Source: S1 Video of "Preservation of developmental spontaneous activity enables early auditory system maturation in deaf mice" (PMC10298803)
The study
The authors delete the gap junction protein connexin 26 (Cx26, gene Gjb2) from the sensory epithelium of the mouse cochlea and examine cochlear and auditory brain activity before and after hearing onset.

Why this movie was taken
It compares calcium signals in excised, prehearing (P7) cochleae kept in overnight culture and imaged at room temperature without sound or added stimulus. Top: control (Tecta-Cre;Gjb2fl/+;R26-lsl-GCaMP3). Bottom: Cx26 cKO (Tecta-Cre;Gjb2fl/fl;R26-lsl-GCaMP3). Grey level is the calcium sensor GCaMP3, brighter when calcium rises, in inner hair cells and inner supporting cells (ISCs). The opening frame is a labelled view: a dashed line separates hair cells (above) from ISCs (below). Confocal optical sections are about 5.4 µm deep, taken at 2 Hz; playback is 10 frames per second. The printed clock reads 240 sec at the end. Scale bar 50 µm.

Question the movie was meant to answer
What calcium activity, if any, occurs in ISCs and inner hair cells of each cochlea, and do its frequency, duration, extent or location differ between control and Cx26 cKO?

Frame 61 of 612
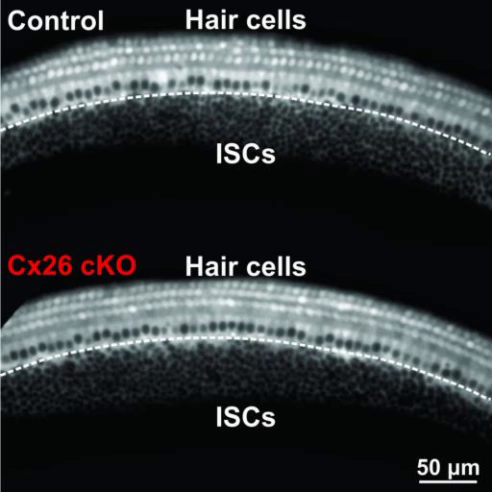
This is the prehearing organ of Corti, a sensory epithelium that generates activity before sound can drive it. Inner hair cells (IHCs) lie beside the inner supporting cells (ISCs), with outer hair cells farther across. From other work, ISCs spontaneously release ATP, which activates P2RY1 receptors and releases calcium from internal stores. Calcium opens TMEM16A chloride channels; the chloride efflux drives potassium out, depolarizing nearby IHCs, which admit calcium and excite auditory neurons (PMC7015667). Cx26 forms gap junctions that couple ISCs, and its hemichannels are a proposed ATP release route. Deleting it therefore tests whether Cx26 is needed to start these events, to spread them, or for neither.

Both epithelia look intact, with ordered hair cell rows beside a tightly packed ISC mosaic, so losing Cx26 has not grossly disorganized the tissue at P7. GCaMP3 is dim in the ISCs of both, outlining a fine mesh with no patch standing out; the view is smooth enough to be a time average, which would hide brief events. Dark round profiles along the IHC row are probably nuclei excluding the sensor. A bright spot in the control row interrupts these dark nuclei and could be lasting raised calcium, strong expression or a stressed cell. This labelled view shows anatomy and usual brightness; brightness over time must show which cells are active.

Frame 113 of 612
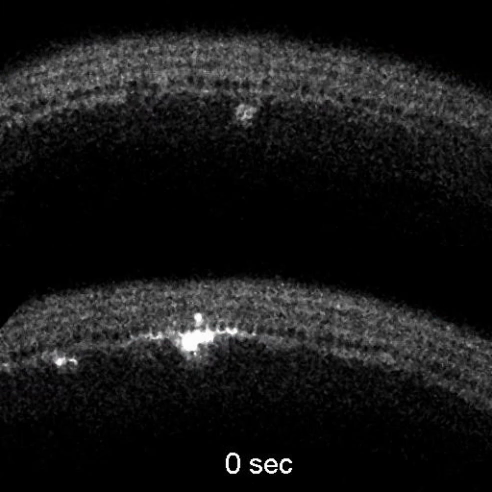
Both cochleae are already active as the recording opens with no stimulus, and the Cx26 cKO shows the larger event, so ISCs can raise calcium without normal Cx26. In the control, one small cluster of ISCs, about 20 µm across and set slightly away from the IHC row, is moderately bright. In the cKO, a saturated patch sits at the IHC–ISC border, and a thin scalloped line extends from it in both directions, skirting the dark round profiles. This probably marks supporting cells wrapped around the IHCs, though IHC cytoplasm could contribute. An isolated bright cell body just across the row may be an IHC. A second, smaller site is active farther along the border.

Released ATP acting on P2RY1 could recruit these neighbours; remaining gap junctions, such as Cx30, might also help. One moment cannot give frequency or spread, and the labelled view's different brightness is not a usable calcium baseline.

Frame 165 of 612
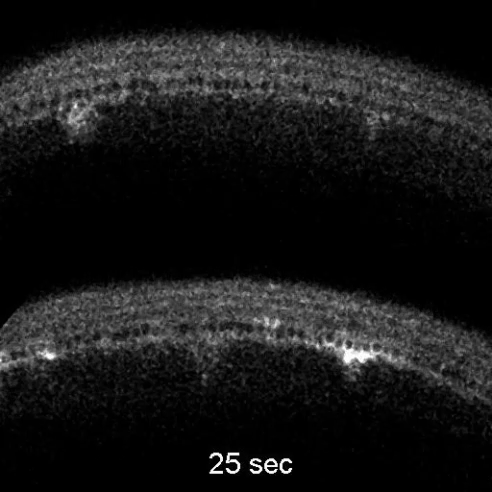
Both epithelia generate brief calcium events that end and then start elsewhere, so neither genotype has a single fixed pacemaker and the Cx26 cKO can initiate events repeatedly. The opening events fade within about 5 s, as expected if calcium is returned to stores or extruded. The control then activates one ISC cluster that waxes and wanes from about 11 s while the IHCs beside it stay dark. A second small ISC cluster glows at 14–17 s, and close by, a border spot and one bright profile capping a dark nucleus appear together at 17 s. By 19 s four such profiles are lit; their regular spacing suggests IHC cytoplasm.

In the cKO, the border near the edge of view is active from 7 s, and a patch of ISCs about 50 µm from the row brightens from about 9 s and then fades in place. At 16 s the nearby border lights abruptly, and calcium then spreads back from the border into the ISCs over the next 3–4 s. The direction is therefore from border to deep ISCs, not a visible wave toward the row, although ATP from the deep patch could have triggered the border without lighting the cells between. From 21 s two, then three profiles cap dark nuclei with only a faint border rise beneath them, so a group of IHCs can respond where local ISC calcium is low, perhaps to potassium or through their own excitability. Further border events start at 19 and 24 s.

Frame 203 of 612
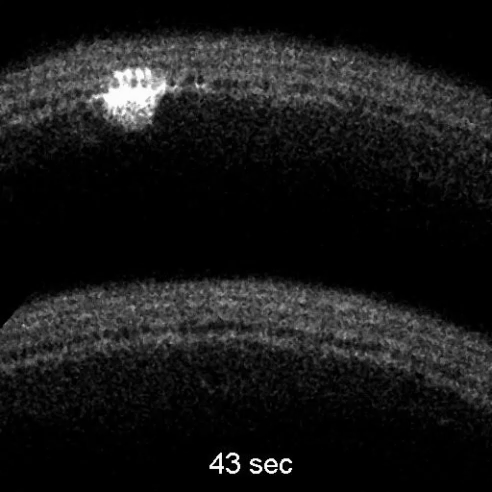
Calcium in inner supporting cells (ISCs) sometimes recruits the hair cell row and sometimes does not. The control's ISC cluster peaks near 28 s and fades over about 10 s, reaching the border, yet the IHCs beside it stay dark, so a lasting ISC rise alone is not enough; potassium there was probably too low to drive them. In living mice, too, many supporting-cell waves fail to synchronize IHCs (PMC11695946). At 42 s only a faint border patch is visible. Within a second a much brighter event fills about 50 µm of ISCs and about five bright profiles just across the border. Their regular spacing, capping dark nuclei, suggests IHC cytoplasm. Thin signal along the border on either side probably follows supporting cells around more IHCs. Potassium depolarizing IHCs would explain the match; the border patch led, but the steep rise hides whether ISCs or IHCs came next.

The cKO border event wanes after 28 s, having lit a single bright profile across the row, while another site flares at 30 s with two bright cells across the row, so this pairing survives without Cx26. An ISC patch farther along is active at the same time with no bright IHCs. The cKO is almost quiet from 36 s. Such irregular bursts and pauses mean no single moment can rank the genotypes.

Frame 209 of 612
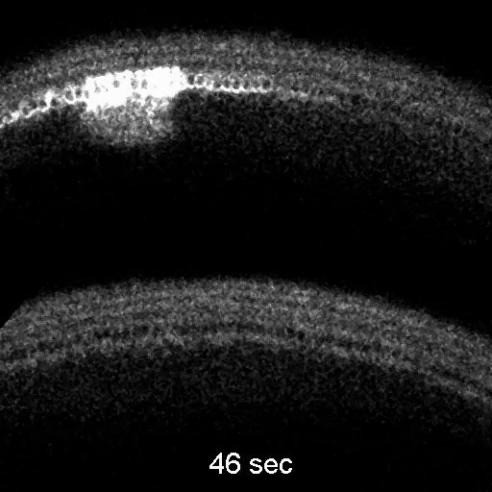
The control event recruits neighbouring inner hair cells (IHCs) into one synchronous group. The five or so bright IHCs at 43 s become roughly ten within 3 s, a continuous block with dark nuclei. Under them, calcium in the ISCs spreads along the row and deeper, each edge advancing about 6 µm/s, while the first ISCs are already dimming and the IHCs stay saturated. ATP spreading outward from the first site would explain the advancing edge, with stores emptying or calcium being cleared behind it. Potassium from the ISCs probably keeps the IHCs depolarized. From other work, such co-activation of neighbours lets cells of similar future pitch fire together.

The thin border signal behaves differently: it advances along the row at roughly 40 µm/s and, by 46 s, reaches more than 100 µm beyond the IHC block, with hardly any deep ISC rise beneath it. In living mice a fast spread along the row, about three times the speed of supporting-cell waves, runs through IHCs while the cells between them stay dark (PMC11695946). Here the signal rings the nuclei while the cytoplasm capping them brightens little, so supporting cells wrapped around the IHCs look more likely, although IHC cytoplasm could contribute. The cKO's similar line argues against an absolute need for Cx26. The cKO remains nearly quiet, probably still between bursts.

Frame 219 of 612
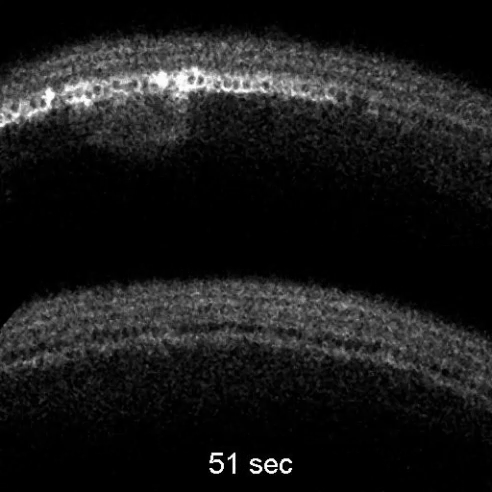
The control event is ending from its middle outward while its edge still recruits cells. In the middle, ISC calcium has been declining steadily since about 44 s, whereas the IHCs stay saturated until about 47 s and then fall faster: by 50 s they are at about a quarter of their peak and the ISCs beneath at about two fifths. IHCs just beyond the block brighten late, as it ends. This fits channels closing as the IHCs repolarize once potassium disperses, while store-released calcium in ISCs is pumped back more slowly. Saturation, however, hides when the IHC decline began.

The thin border signal outlasts both. It keeps advancing to about 48 s, when it has run far along the row, and it is still bright around the nuclei there at 51 s. Its separate timing supports a distinct response, probably in the supporting cells around the IHCs, perhaps with slower calcium clearance or lingering ATP. The cKO remains quiet, about 15 s into its pause, which is still too short to show a lower event rate.

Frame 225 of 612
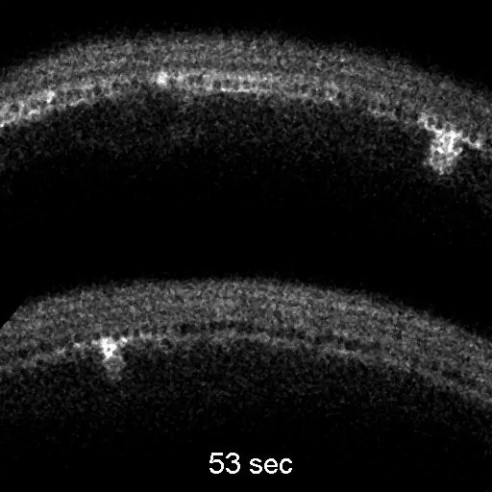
The control's large event ends as calcium falls in both ISCs and IHCs, and both cochleae then start new, separate events. Within about 2 s of 51 s, the leftover ISC patch falls to baseline, its leading edge fading last, and most IHCs drop to dim rims around their nuclei. The thin border signal dims more slowly and remains patchy, still consistent with slower clearance in the supporting cells.

Far along the control row, ISCs set back from the border brighten faintly. About half a second later the whole cluster is bright up to the border, with a short scalloped line on either side. This ISC-first order fits ATP release deep in the epithelium driving a response at the row, though no IHC block has joined yet.

The Cx26 cKO also restarts after about 16 s of quiet, in a narrow ISC column brightest at the border. Its pause was therefore temporary, and initiation without Cx26 remains intact, with an early shape similar to the control's.

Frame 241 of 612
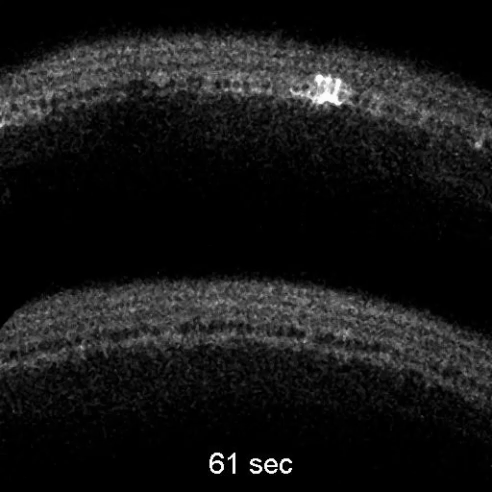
The ISCs that took part in the control's large event now become dimmer than they were at rest. By 57 s their signal has dropped to less than half its earlier resting level and it stays there, with the border supporting cells next to them also dimmed, while the hair cells in the same stretch barely change. Bleaching would not spare the hair cells. Calcium pumped below its resting level, or loss of water and shrinkage of the ISCs, which is known to follow such events (PMC7015667), could explain it.

The far control event recruits the row: by 55 s calcium outlines several dark nuclei to one side of the ISC cluster, in IHC cytoplasm, surrounding supporting cells or both. ISCs, border and row then fade in parallel and are nearly gone by 61 s, so here no layer clears clearly last.

A new control event starts between 59 and 60 s, with bright bars crossing the row and joining at its ISC edge, probably IHCs and the supporting cells between them. Almost no deep ISC signal appears, so ATP released by border supporting cells could start such an event without a deep ISC start.

In the cKO, border calcium briefly extends along the row at 54–55 s, then nearly vanishes by 57 s. This event is smaller and shorter than the control's, but one pair cannot establish a genotype difference.

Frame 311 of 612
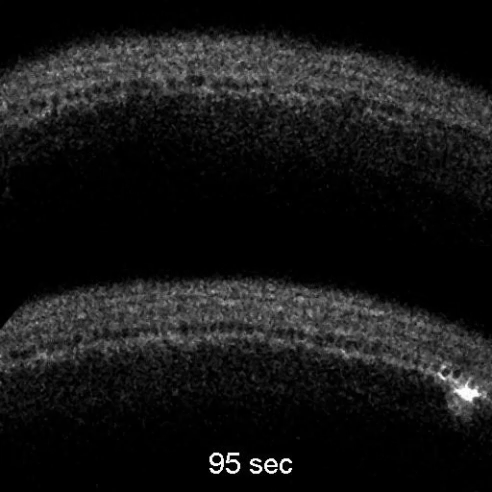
Both epithelia keep producing short, separate events, and a stretch of tissue can soon be active again. In the control, calcium at the 61 s site has fallen by 67 s. By 73 s an overlapping part of the IHC border is bright again, so these cells recover within about 12 s, probably as stores refill and receptors regain sensitivity. A second site far along the row is active at the same time.

At 89 s control calcium fills bars across the IHC row, while a separate ISC cluster set back from the border glows near IHCs that remain dim. ISC calcium therefore need not coincide with a visible IHC rise; potassium may be too low or not yet at the row. Both are gone by 95 s.

The Cx26 cKO shows two small border events at nearly the same place (73 and 84 s), then a larger one at 95 s, with a saturated border, a fainter ISC patch behind it and outlined nuclei alongside. Larger multicellular responses therefore persist without Cx26, though ISC–IHC order here is unresolved.

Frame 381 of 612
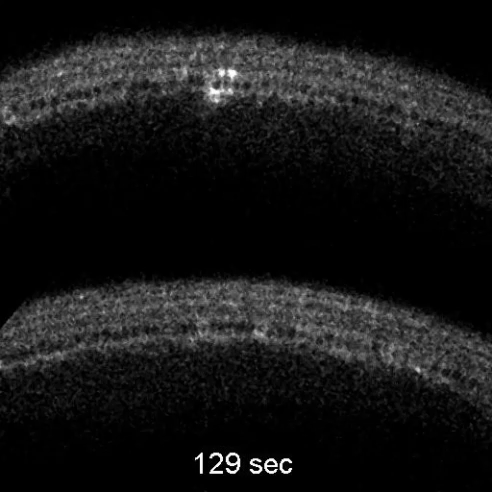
Loss of Cx26 does not prevent a full multicellular response, and here its onset order is visible: supporting cells first, IHCs about a second later. At 121 s the cKO tissue is quiet. At 122 s a saturated border patch appears with a scalloped line on both sides, while the cytoplasm capping the IHC nuclei is still dark. By 123 s a wedge of ISCs tapers away from the row and two or three profiles, probably IHCs, are lit across it. All of it is nearly gone by 128 s. ATP acting on P2RY1 could recruit these cells without Cx26, with potassium then exciting the IHCs. Earlier, the cKO's 95 s event fades by about 102 s, a small border event occurs at 105–108 s, and a compact event at 113–117 s joins a border cluster to about two IHCs.

The control is near-silent from 95 to 106 s, apart from its dimmed ISC stretch slowly recovering, then shows weak border signal at the edge of view until 113 s. At 116 s a border patch leads about three IHC profiles. At 125 s a border spot appears alone, and bars flanking dark nuclei follow within 1–2 s. From 126 to 128 s a single profile a few cells along the row flares with no border signal beneath it, probably one IHC acting independently. The cKO has the larger event here, so event size overlaps between genotypes.

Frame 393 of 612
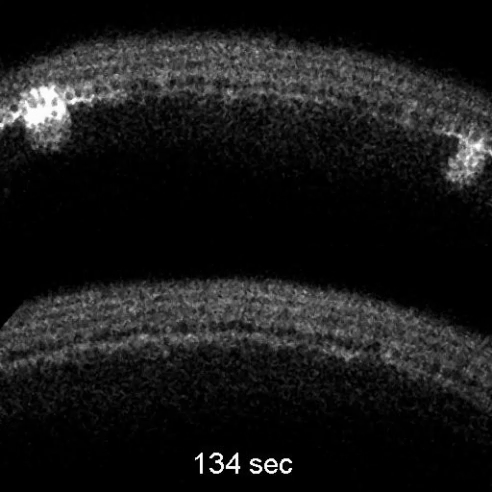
The control again starts at the border and the IHCs join afterwards, this time in a larger event. At 132 s calcium rises in a spot one or two cells wide on the ISC side of the row. Within about 1 s it becomes a saturated cluster just reaching across the row, and by 134 s it fills several IHCs around dark nuclei, with fainter ISCs behind. This fits local ATP release recruiting neighbouring ISCs, whose potassium then depolarizes IHCs. The scalloped border line again runs ahead along the row.

Far along the row, an ISC cluster set back from the border brightens by 133 s, and its border signal follows strongly by 134 s. No wave crosses the quiet tissue between, so the two sites probably start independently.

In the earlier compact event, the far side of the nuclei fades by 131 s while the ISC side lasts until about 133 s, suggesting IHCs and slower-clearing border supporting cells. The Cx26 cKO loses one small border spot and goes quiet, another pause too short to rank the genotypes.

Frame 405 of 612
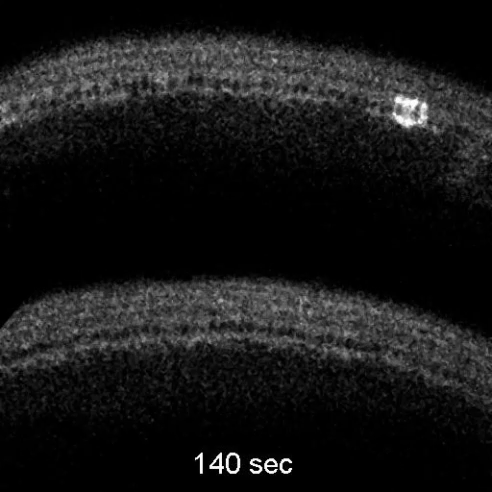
Both control events now end, with calcium clearing in a different order at each, and a third starts on the side of the IHC row away from the ISCs. At the first site, IHCs stay saturated until about 136 s, then fall to near baseline by 139 s. A fringe outlines several more dark nuclei along the row at 135–136 s, but these cells never brighten strongly, probably because the ATP or potassium rise is weakening. At the second site only one IHC profile lights clearly; it fades by 139 s while ISCs behind it still glow, so the border is not always last to clear.

At 139 s, a pair of small spots caps the IHC nuclei on the side away from the ISCs, the place where IHC cytoplasm lights in other events, with only a faint trail toward the border. A second later calcium encircles a few nuclei, while deeper ISCs stay dark. The IHCs themselves therefore probably fired first, which prehearing IHCs can do without a supporting-cell wave in other work (PMC11695946). Supporting cells between them remain possible as the source, but the ISC-first order is not universal.

The Cx26 cKO stays quiet, extending its pause.

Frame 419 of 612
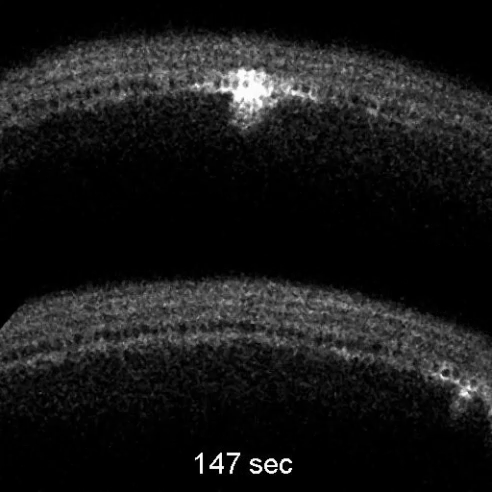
The control event around the IHC nuclei stays local: calcium fills the bars between a few nuclei through 142 s, then mostly clears by 144 s, while deeper ISCs never respond. A response in the row can therefore end without recruiting the ISC field, probably because any ATP released stays too low or too confined.

The next control event starts in ISCs and then recruits the row. At 144 s a faint ISC streak lies just behind the border. A second later calcium saturates a column of ISCs up to the border, and the scalloped line already runs along the row, but the cytoplasm capping the IHC nuclei is still dark. By 146 s the IHC caps are bright, and the block widens over the next second. This order supports ISCs driving IHCs through potassium, with ATP probably widening the response. A tiny border spot that flickers at 142 s lies about 20 µm away and is gone before the event begins, so it is probably unrelated.

The Cx26 cKO ends its roughly 12 s pause with a thin border line at 145–146 s that outlines a dark nucleus. An ISC patch behind it is clear by 147 s, so here the border appears to lead, and initiation still does not require Cx26.

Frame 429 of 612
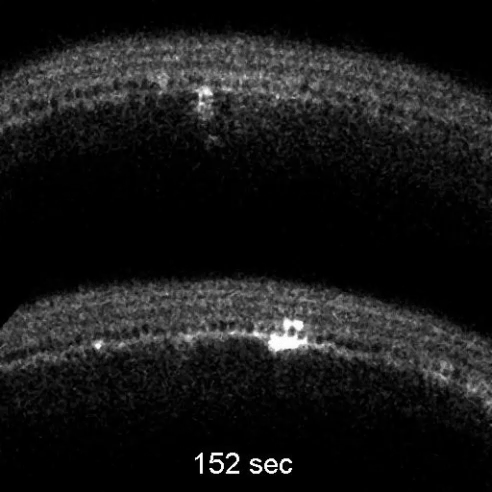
The Cx26 cKO again starts at the border, with IHCs following. A site silent at 150 s has a compact saturated border patch by 151 s. About a second later the patch has widened, and a bright pair of profiles, probably IHC cytoplasm, appears across the row beyond dark nuclei. The sequence matches the control's, so potassium released by ISCs probably still excites IHCs without Cx26. Elsewhere, one tiny border spot glows from 148 to 152 s without recruiting neighbours, perhaps because too little ATP is released. The cKO's event at 147 s fades.

The control's large event collapses from saturation at 148 s to near baseline by 152 s. At 150 s a second narrow ISC column is active, separated from the first by dimmer ISCs, so it may be a separate release site or a patch more sensitive to spreading ATP. It outlasts the IHC signal nearby, another case where ISC calcium persists without a strong IHC response.

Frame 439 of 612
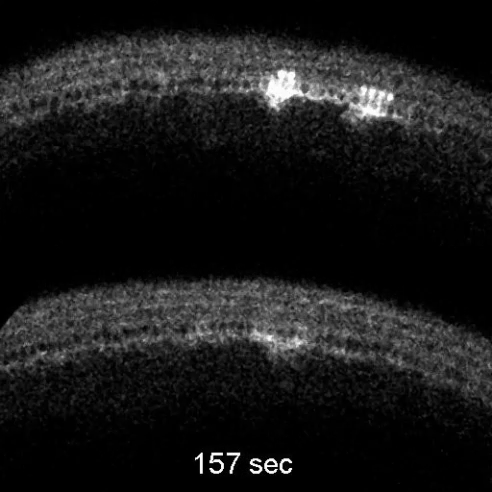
The control recruits two groups of IHCs in quick succession, and this time active border cells join them. At 154 s, as the leftover ISC column fades, a border patch and a single IHC profile are bright at a new site. By 156 s four evenly spaced IHC profiles are lit there. A second site is now saturated at the border, and its IHC side fills by 157 s, so the border leads there. A scalloped line links the sites, skirting dark IHC nuclei that stay unfilled. A signal along border supporting cells, carried by ATP or coupling, may have triggered the second site, but two independent starts remain possible because the link's onset was missed.

The Cx26 cKO event widens to about three IHCs by 154 s, with a border line alongside. The IHCs have largely faded by 156 s, while dim border calcium lasts to 157 s. This repeats the slower border clearance seen in several control events, so Cx26 is not needed for that order.

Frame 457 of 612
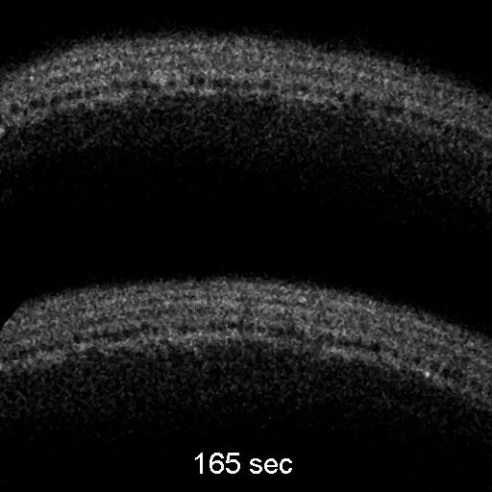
The two linked control sites shut down separately, in the order they lit up, so each patch probably clears its own calcium even if one site triggered the other. At the first, the four IHCs dim sharply by 158 s and are near baseline by 160 s. The second is still saturated at 158 s, with one more IHC profile filled beside the block. Its IHCs remain bright at 160 s but drop to near baseline by 161 s, while a small ISC patch at the border lingers another second. That fast IHC fall fits calcium channels closing as potassium is cleared and the cells repolarize. Slower ISC clearance would fit store-derived calcium being pumped back. The line joining the sites has largely faded by 160 s.

The Cx26 cKO loses its border calcium by 160 s. At 165 s a tiny spot glows farther along its border, with no neighbours recruited. Both epithelia are otherwise near rest, and the control shows that its own activity also pauses.

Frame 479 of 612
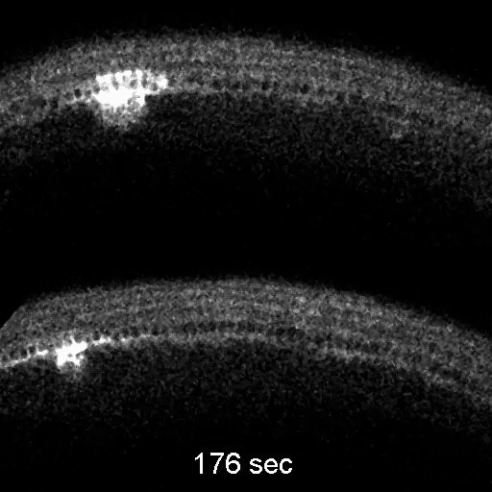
Inner supporting cells (ISCs) at the border again lead and IHCs follow, this time from a nearly silent baseline and in the same stretch that produced the control's large event at 43 s. Those ISCs had been dimmer than rest ever since and regained most of their resting signal only by about 160 s; none of them took part in a strong event in between. A long recovery may therefore follow a very large event, though a single repeat cannot show that the dimming caused the silence.

The control rests from about 162 to 171 s, then at 173 s one compact saturated spot, one or two cells wide, appears on the ISC side. By 174 s it has become a cluster with one or two IHC profiles lit across the row. By 176 s six or more IHCs cap their dark nuclei, and dimmer ISCs respond behind the core. The IHC block reaches a few cells past the bright ISCs on one side, probably because potassium or ATP spreads along the row.

The Cx26 cKO's tiny spot at 165 s fades without recruiting neighbours. At 174 s a faint border line and a small ISC spot appear, and by 176 s calcium saturates an ISC cluster. The scalloped line runs far in both directions around IHC nuclei that stay dark, with no clear IHC block yet, so this spread along the border does not need Cx26.

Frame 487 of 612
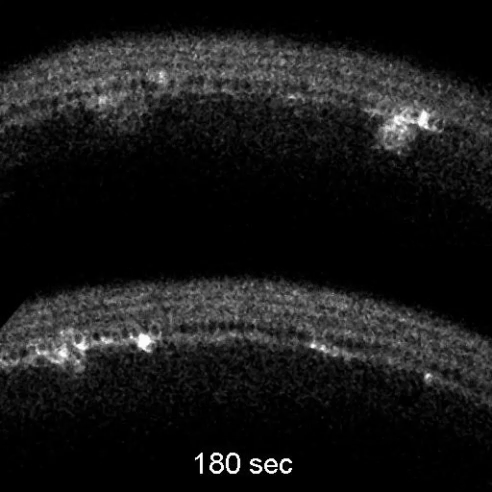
The control now shows the clearest case of deep ISCs leading the row. At a new site, ISCs set back from the border glow faintly at 176 s and brighten through 178 s while the row stays dark. By 179 s the adjacent border and a bright profile, probably an IHC, have joined. That lead of about 2–3 s fits ATP spreading to the border, with potassium then depolarizing the IHC.

The control's earlier event collapses mainly between 178 and 179 s. Most IHCs drop to near baseline together, but two at the end of the block stay bright slightly longer, as expected if potassium reached and left them later. A dim ISC patch outlasts most of them.

In the Cx26 cKO, bright profiles across the row join the ISC cluster by 177 s, so the missing IHC response was only delayed. It fades by 180 s as small border sites appear elsewhere. One lies on the lingering border line, which may have triggered it. Initiation at several sites therefore persists without Cx26.

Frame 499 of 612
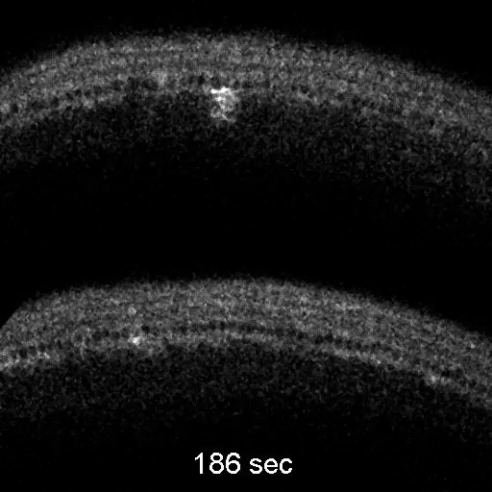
The control finishes its deep-ISC-led event without recruiting a large IHC block. Calcium in the ISC patch, the border and the one bright IHC-like profile dims together from 181 s and is nearly gone by 185 s, so a strong ISC response can stay confined to a few IHCs. ATP or potassium probably fell before it could reach more of the row. At 186 s a new site lights up in previously quiet tissue between the last two events, with a border cap and a narrow ISC column appearing within about 1 s. Which layer led is unresolved.

In the Cx26 cKO, the compact spot on the border line becomes a saturated cluster by 181–182 s and holds until about 184 s, shrinking to a small spot by 186 s with no clear IHC block. The line beside it dims first, so border calcium does not always outlast the core. The two small sites farther along fade without spreading, probably because too little ATP was released. Loss of Cx26 still permits both growing and failed starts.

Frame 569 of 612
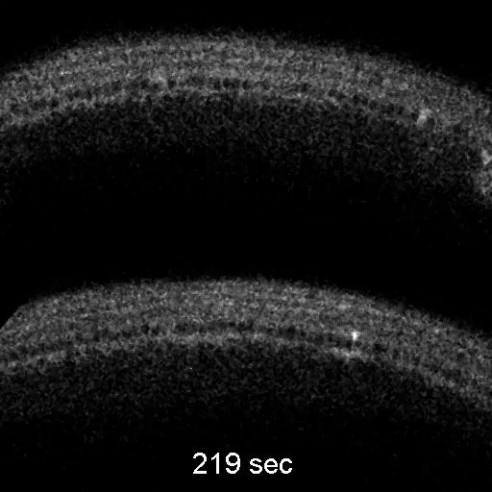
The Cx26 cKO keeps making full border-to-IHC events, and a recently active stretch of ISCs can fire again quickly. Farther along its row a saturated border cluster appears at 190 s with a scalloped line on both sides, and IHC profiles join by 192 s. The border site that had shrunk to a spot at 186 s is quiet until a border patch flares at 194 s; a profile across the row joins a second later. Store refilling and P2RY1 recovery therefore probably take 10 s or less there without Cx26. At 204–207 s one profile across the row flares alone, with no border signal beneath it, probably a single IHC firing independently, as many do in living mice (PMC11695946). A smaller border and ISC event follows nearby at 205–209 s. From 214 to 218 s a border patch and up to three IHC profiles light together; the profile left at 219 s is the last of these to clear.

The control's ISC column from 186 s lasts until about 192 s with little IHC response. A compact ISC and border cluster at 200–207 s likewise recruits no clear IHC block, while a few deep ISCs glow at 207–211 s. At 209 s a border ISC cluster starts farther along, and a second later calcium rings several IHC nuclei, again ISC first. A neighbouring site at the edge of view follows at 213 s, joined by a border line. By 219 s only one IHC profile and faint ISC signal remain.

